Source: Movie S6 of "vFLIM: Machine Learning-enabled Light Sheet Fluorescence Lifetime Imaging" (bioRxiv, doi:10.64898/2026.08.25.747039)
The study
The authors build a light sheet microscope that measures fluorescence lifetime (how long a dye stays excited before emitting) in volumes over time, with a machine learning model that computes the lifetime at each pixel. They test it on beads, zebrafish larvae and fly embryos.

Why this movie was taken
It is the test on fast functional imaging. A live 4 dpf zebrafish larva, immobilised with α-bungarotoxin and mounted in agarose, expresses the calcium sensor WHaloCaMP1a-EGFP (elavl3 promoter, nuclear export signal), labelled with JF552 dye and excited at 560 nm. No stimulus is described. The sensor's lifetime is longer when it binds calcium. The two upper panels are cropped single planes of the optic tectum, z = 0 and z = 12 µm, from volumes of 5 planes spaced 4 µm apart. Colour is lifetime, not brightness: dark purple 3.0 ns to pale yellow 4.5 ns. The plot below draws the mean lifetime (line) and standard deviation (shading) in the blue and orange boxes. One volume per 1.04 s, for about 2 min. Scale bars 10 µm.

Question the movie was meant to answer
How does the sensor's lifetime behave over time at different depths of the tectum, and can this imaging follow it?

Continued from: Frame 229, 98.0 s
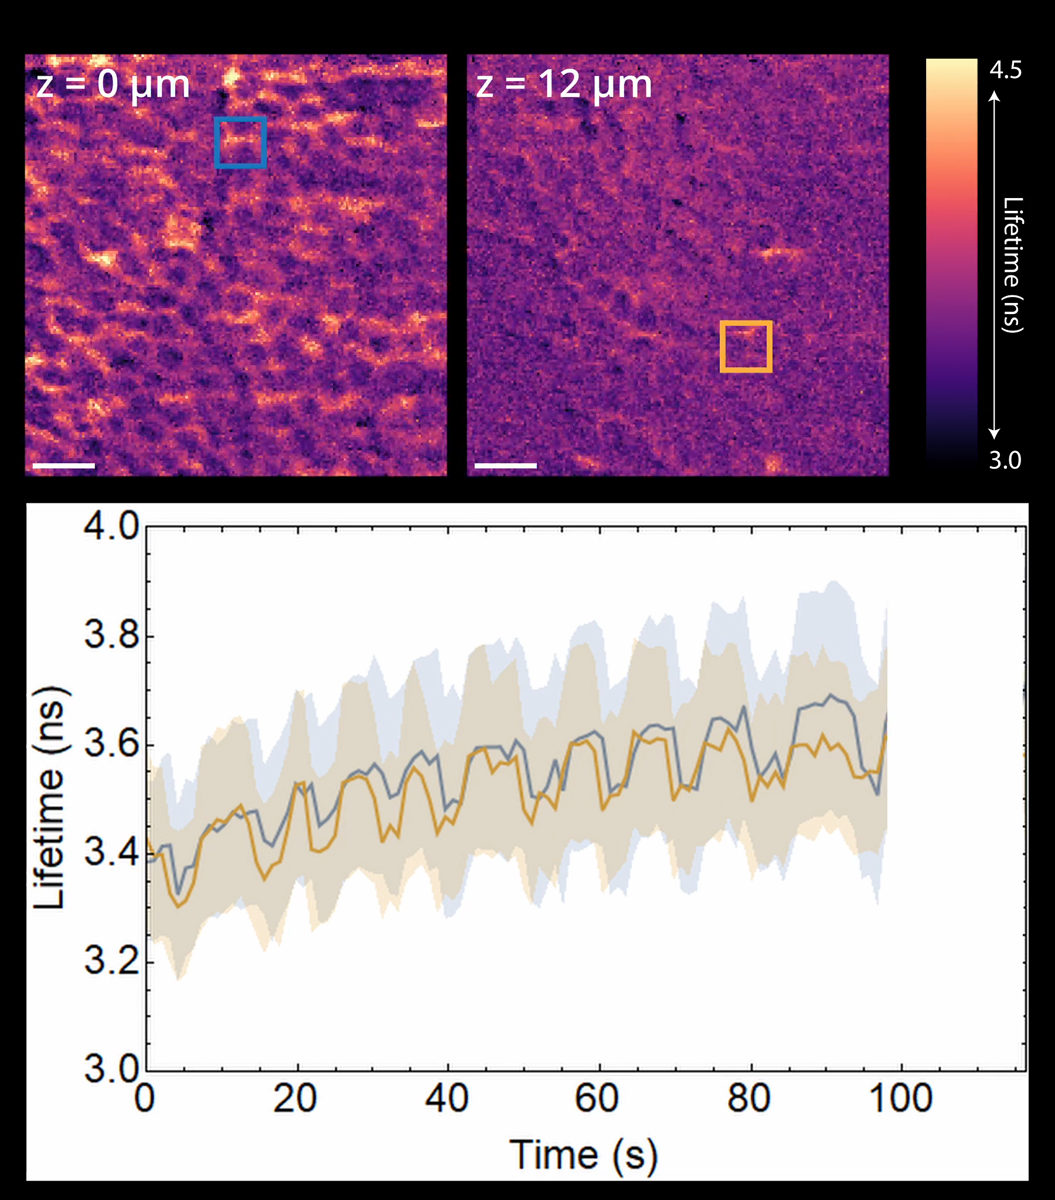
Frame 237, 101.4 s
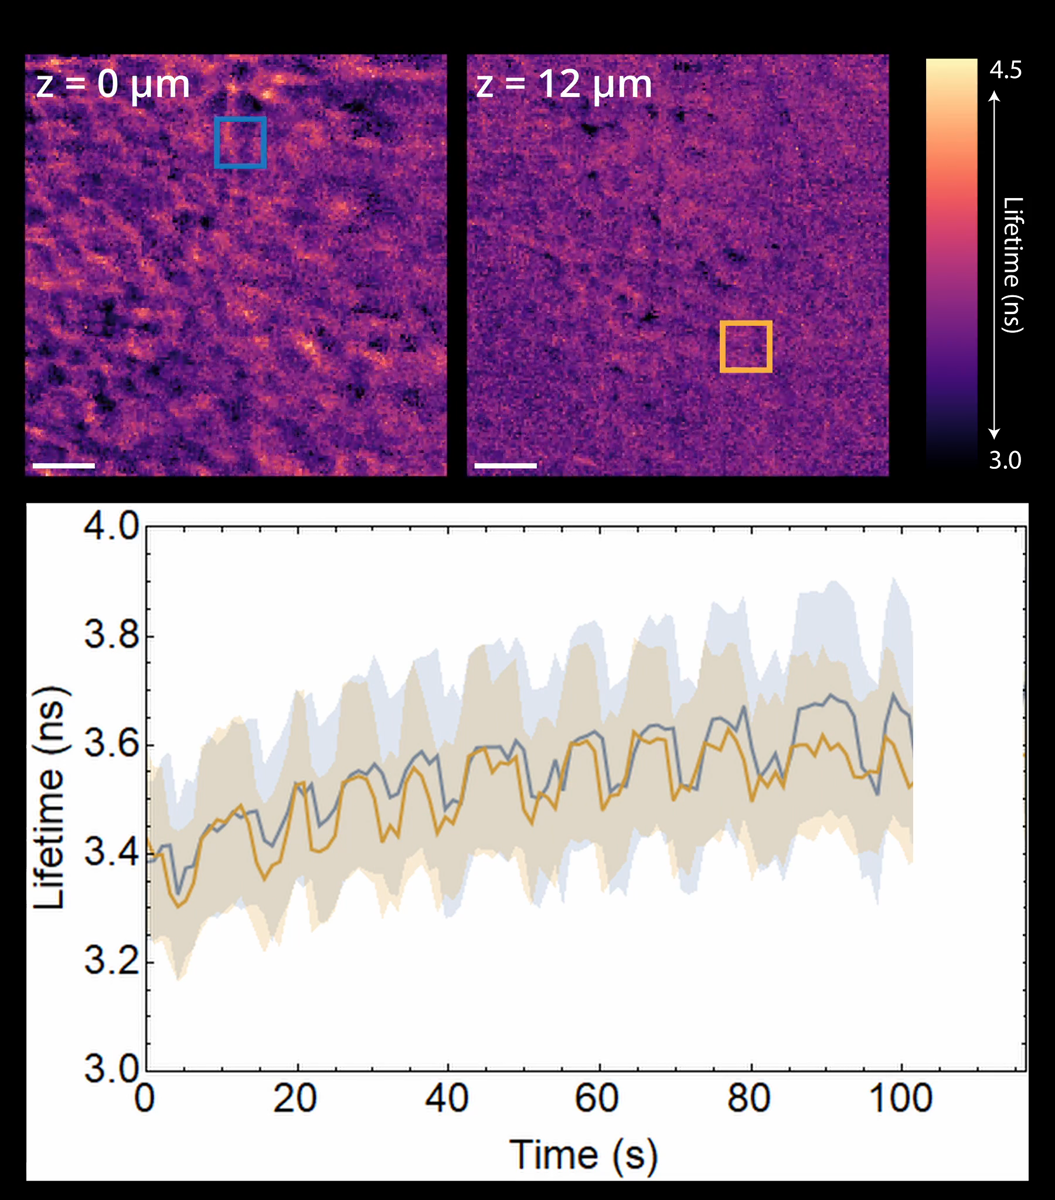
The tectal tissue stays in its original section for only about 3 s before sliding out again, so the fall in lifetime is once more probably displacement rather than calcium clearance. At 12 µm the streak weakens by 99.2 s and is replaced by short-lifetime patches at 100.1 s, while the surface neurons only soften. By 101.4 s the surface cytoplasmic outlines and the rosette have given way to short-lifetime gaps across many neurons at once.

Surface departures are now about 7 s apart, straight after a 13 s gap. That abrupt change fits poorly with the slow heart-rate drift I invoked; irregular body movement, or aliasing of a more variable heartbeat, remains possible.

During the brief hold, the boxed surface region again reaches about 3.69 ns with a wide spread, matching its high near 91 s, while the deeper region peaks near 3.62 ns. The high therefore recurs with the section, favouring sensor-rich cytoplasm or a sustained local elevation over a single calcium transient.

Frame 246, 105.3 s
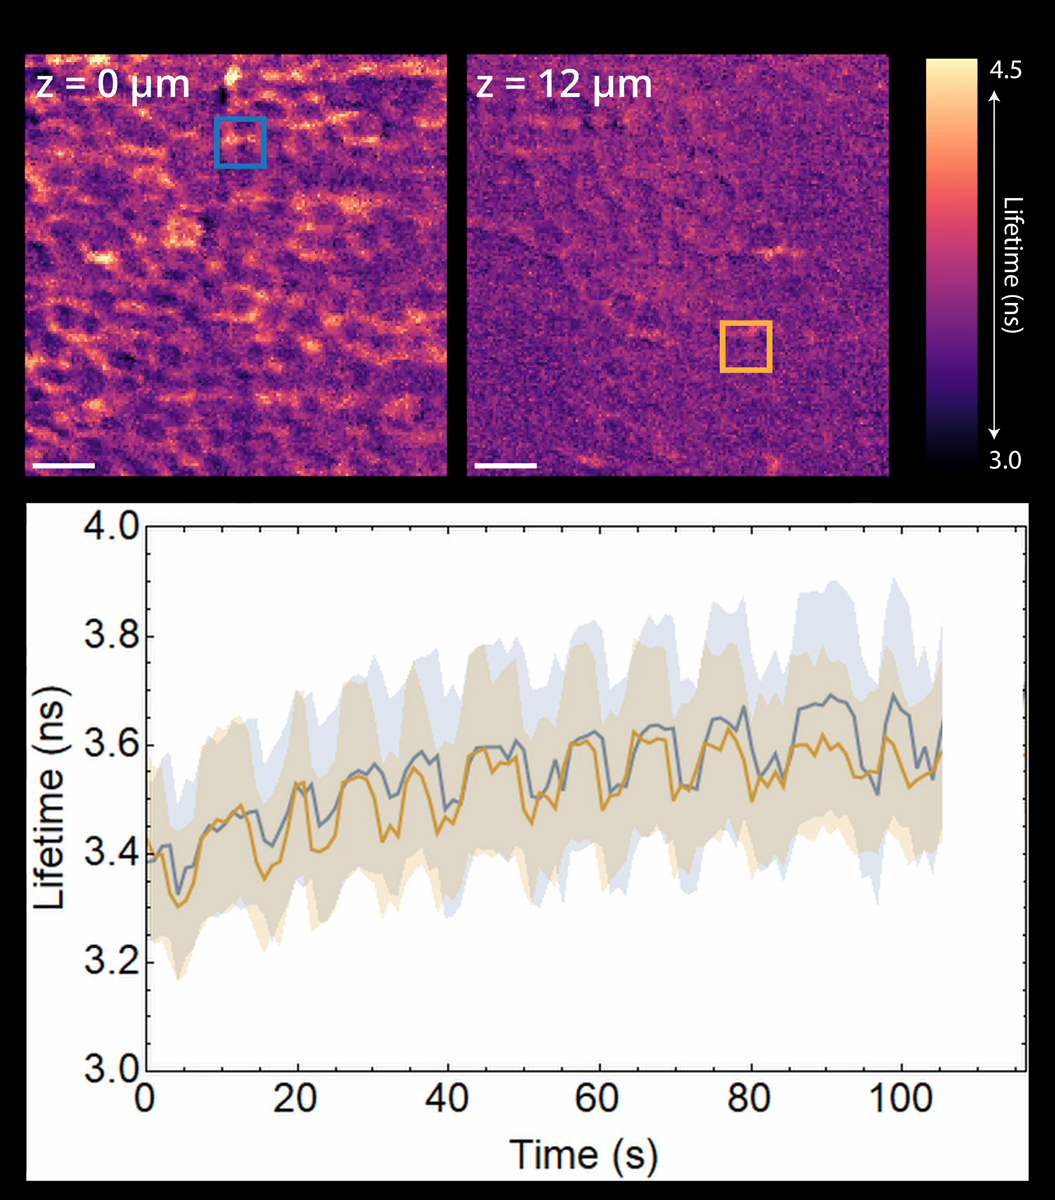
The tectal tissue keeps sliding for 2-3 s and then returns to its original section, so the lengthening of lifetime across many surface neurons again probably reflects cytoplasm re-entering the plane, not synchronous calcium entry. Short-lifetime gaps between the surface cells deepen by 103.1 s. At 12 µm the streak is back by 104.0 s while the surface is still displaced. The surface passes through an intermediate pattern at 104.8 s, and by 105.3 s its fine outlines, elongated patch and rosette are restored.

The boxed surface mean rises briefly to about 3.60 ns near 103 s, falls to about 3.54 ns, then rebounds to 3.64 ns. The brief rise has no matching lengthening across the plane and is as small as earlier wobbles, so it is weak evidence for a local calcium change.

The deeper region recovers to about 3.59 ns. Neither depth exceeds its recent highs, and this return follows the last by about 7 s, after a gap of about 12 s, so the rhythm remains irregular.

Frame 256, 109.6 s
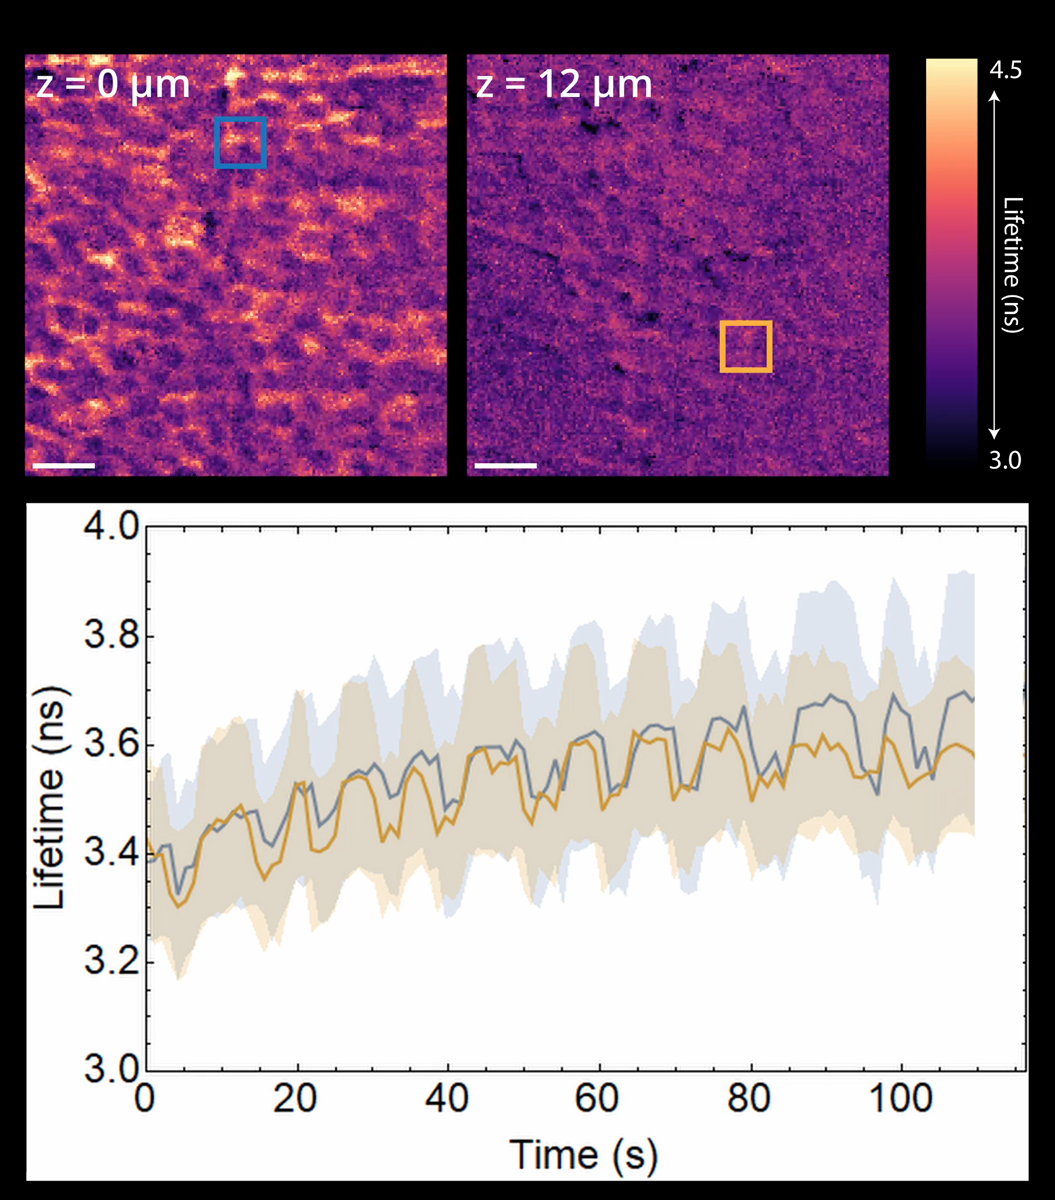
The tectal tissue holds its original section for about 4 s and then begins to slide again, deeper plane first. Through 108.7 s the neurons keep the same outlines at both depths, and none shows a separable calcium transient. By 109.6 s the 12 µm plane has lost its streak, and scattered short-lifetime patches have appeared, one close to where the streak was. The surface plane has not followed yet: its cytoplasmic outlines and the rosette stay crisp, and its lifetimes are if anything slightly longer than a volume earlier. Calcium clearance could shorten the streak's lifetime, but it would not bring new structures into view across the plane, so displacement remains the better reading.

During the hold, the boxed surface region climbs to about 3.70 ns, essentially its level near 91 and 99 s, while the deeper region again peaks near 3.60 ns. The roughly 0.1 ns gap thus recurs in three successive holds, which fits a sustained local difference, whether from calcium, sensor-rich cytoplasm or uneven bleaching, better than a firing event.

The deeper plane's departures are now about 9-10 s apart, back within the earlier range.

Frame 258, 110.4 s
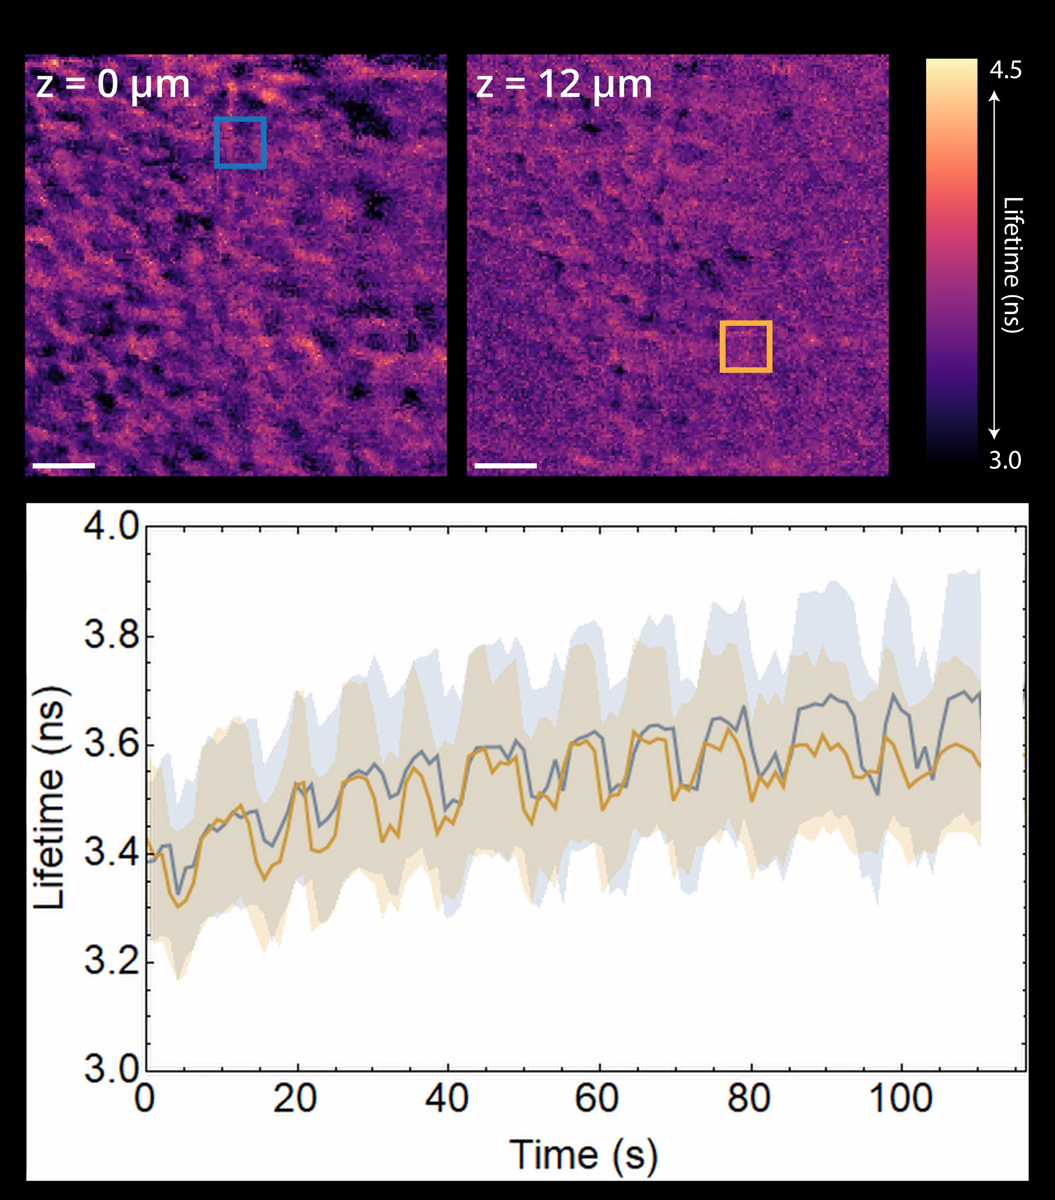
The tectal tissue completes its slide out of the original section, with the surface plane following the 12 µm plane by about one volume. The shortening of lifetime across the surface neurons is therefore again better read as motion than as calcium clearance. At 110.0 s their cytoplasmic outlines, the elongated patch and the rosette are still in place. By 110.4 s all have given way at once to blurred cytoplasm and cell-sized short-lifetime gaps. Neurons pumping out calcium would keep their outlines and would probably recover at different rates, whereas here a rosette that has looked bright in each recent hold vanishes together with its neighbours.

The 12 µm plane was already displaced and changes little, its boxed mean easing to about 3.56 ns. The surface mean has only begun to fall from about 3.69 ns, so this trough's depth is not yet known.

Surface departures are now about 9 s apart, after gaps of 13 and 7 s, so the rhythm remains irregular.

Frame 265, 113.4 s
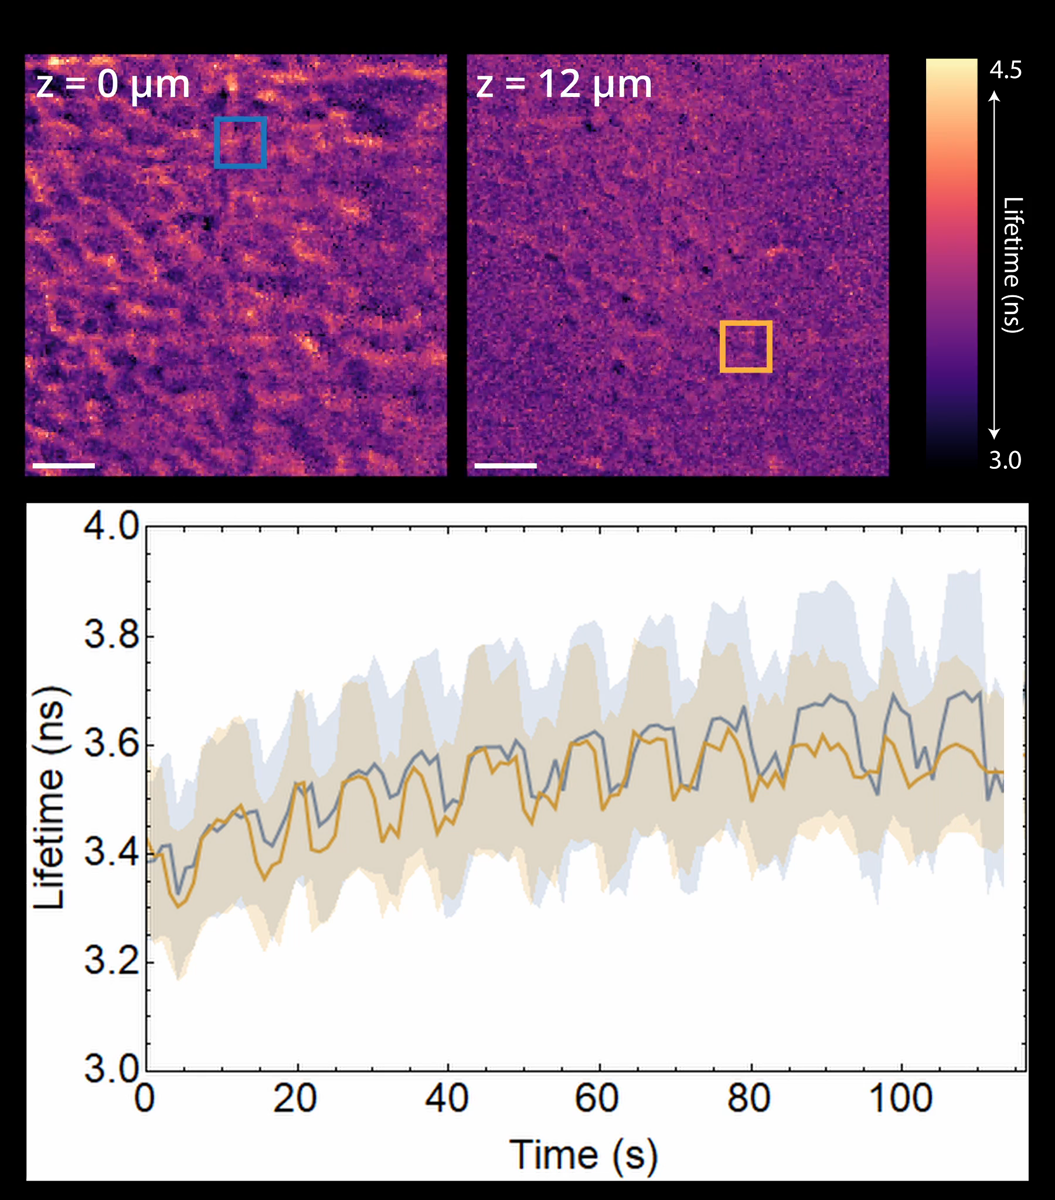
The tectal tissue wobbles while displaced and then starts back toward its original section, so the final lengthening of lifetime across many surface neurons is better read as cytoplasm re-entering the plane than as synchronous firing. Short-lifetime gaps soften at 111.7 s and deepen again by 112.6 s, and the boxed surface mean rises by about 0.03-0.05 ns and falls back in part, much like the earlier wobbles. By 113.4 s long-lifetime outlines reappear across the surface, but the full original pattern is not yet back. At 12 µm a short piece of the streak shows again.

The surface trough, near 3.50 ns, lies about 0.2 ns below the preceding hold, so motion alone can probably shift this region's mean by about two-thirds of its entire slow climb. The deeper region stays near 3.55 ns, only about 0.05 ns below its last peak, a smaller swing than in earlier cycles. Its boxed structure may have lost contrast, perhaps through bleaching, or moved less. No neuron shows a separable transient.

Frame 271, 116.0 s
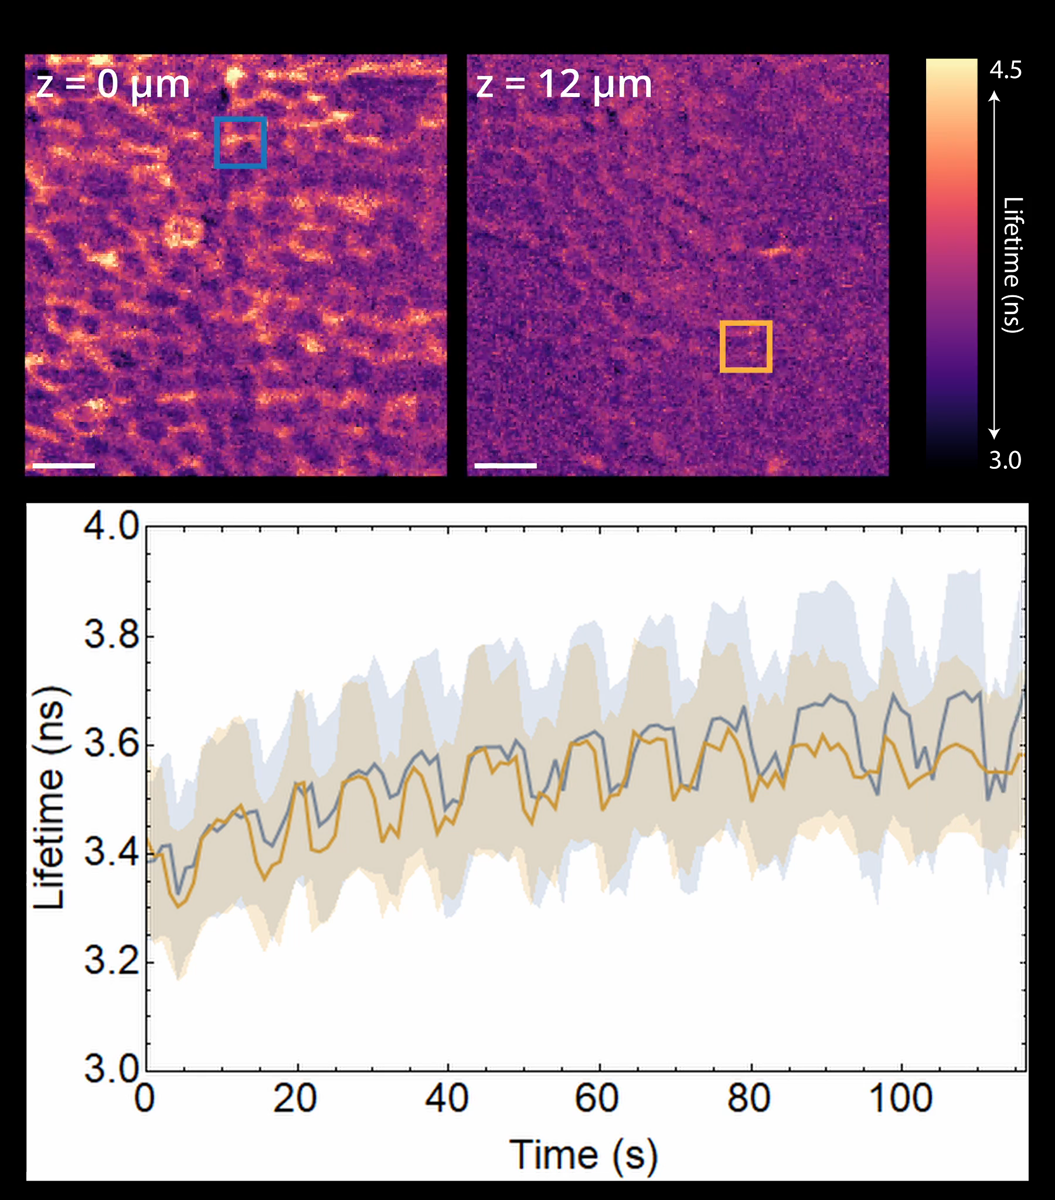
The tectal tissue completes its swing back into the original section, so the lengthening of lifetime across the surface neurons again probably comes from cytoplasm re-entering the plane rather than synchronous firing. At 12 µm the short piece of streak lengthens by 114.7 s. The surface cells, already partway back at 113.4 s, still show an intermediate pattern with a faint rosette, and by 115.6 s their outlines and the rosette are fully restored.

The surface mean rebounds to about 3.70 ns, matching recent holds, while the deeper one reaches only about 3.58 ns and its boxed structure stays faint.

Over the whole recording, lifetime within the original section rose by roughly 0.3 ns at the surface and 0.2 ns deeper, mostly early. At the surface the dark cell centres rose as much as the cytoplasmic outlines, which is unexpected for a sensor kept out of nuclei unless background or out-of-focus light contributes. The initial bright cluster and elongated patch ended shorter than their early peaks. The imaging follows tissue motion volume by volume, but no neuron showed a brief, separable calcium transient, and the slow climb could be sustained calcium, bleaching or measurement drift.

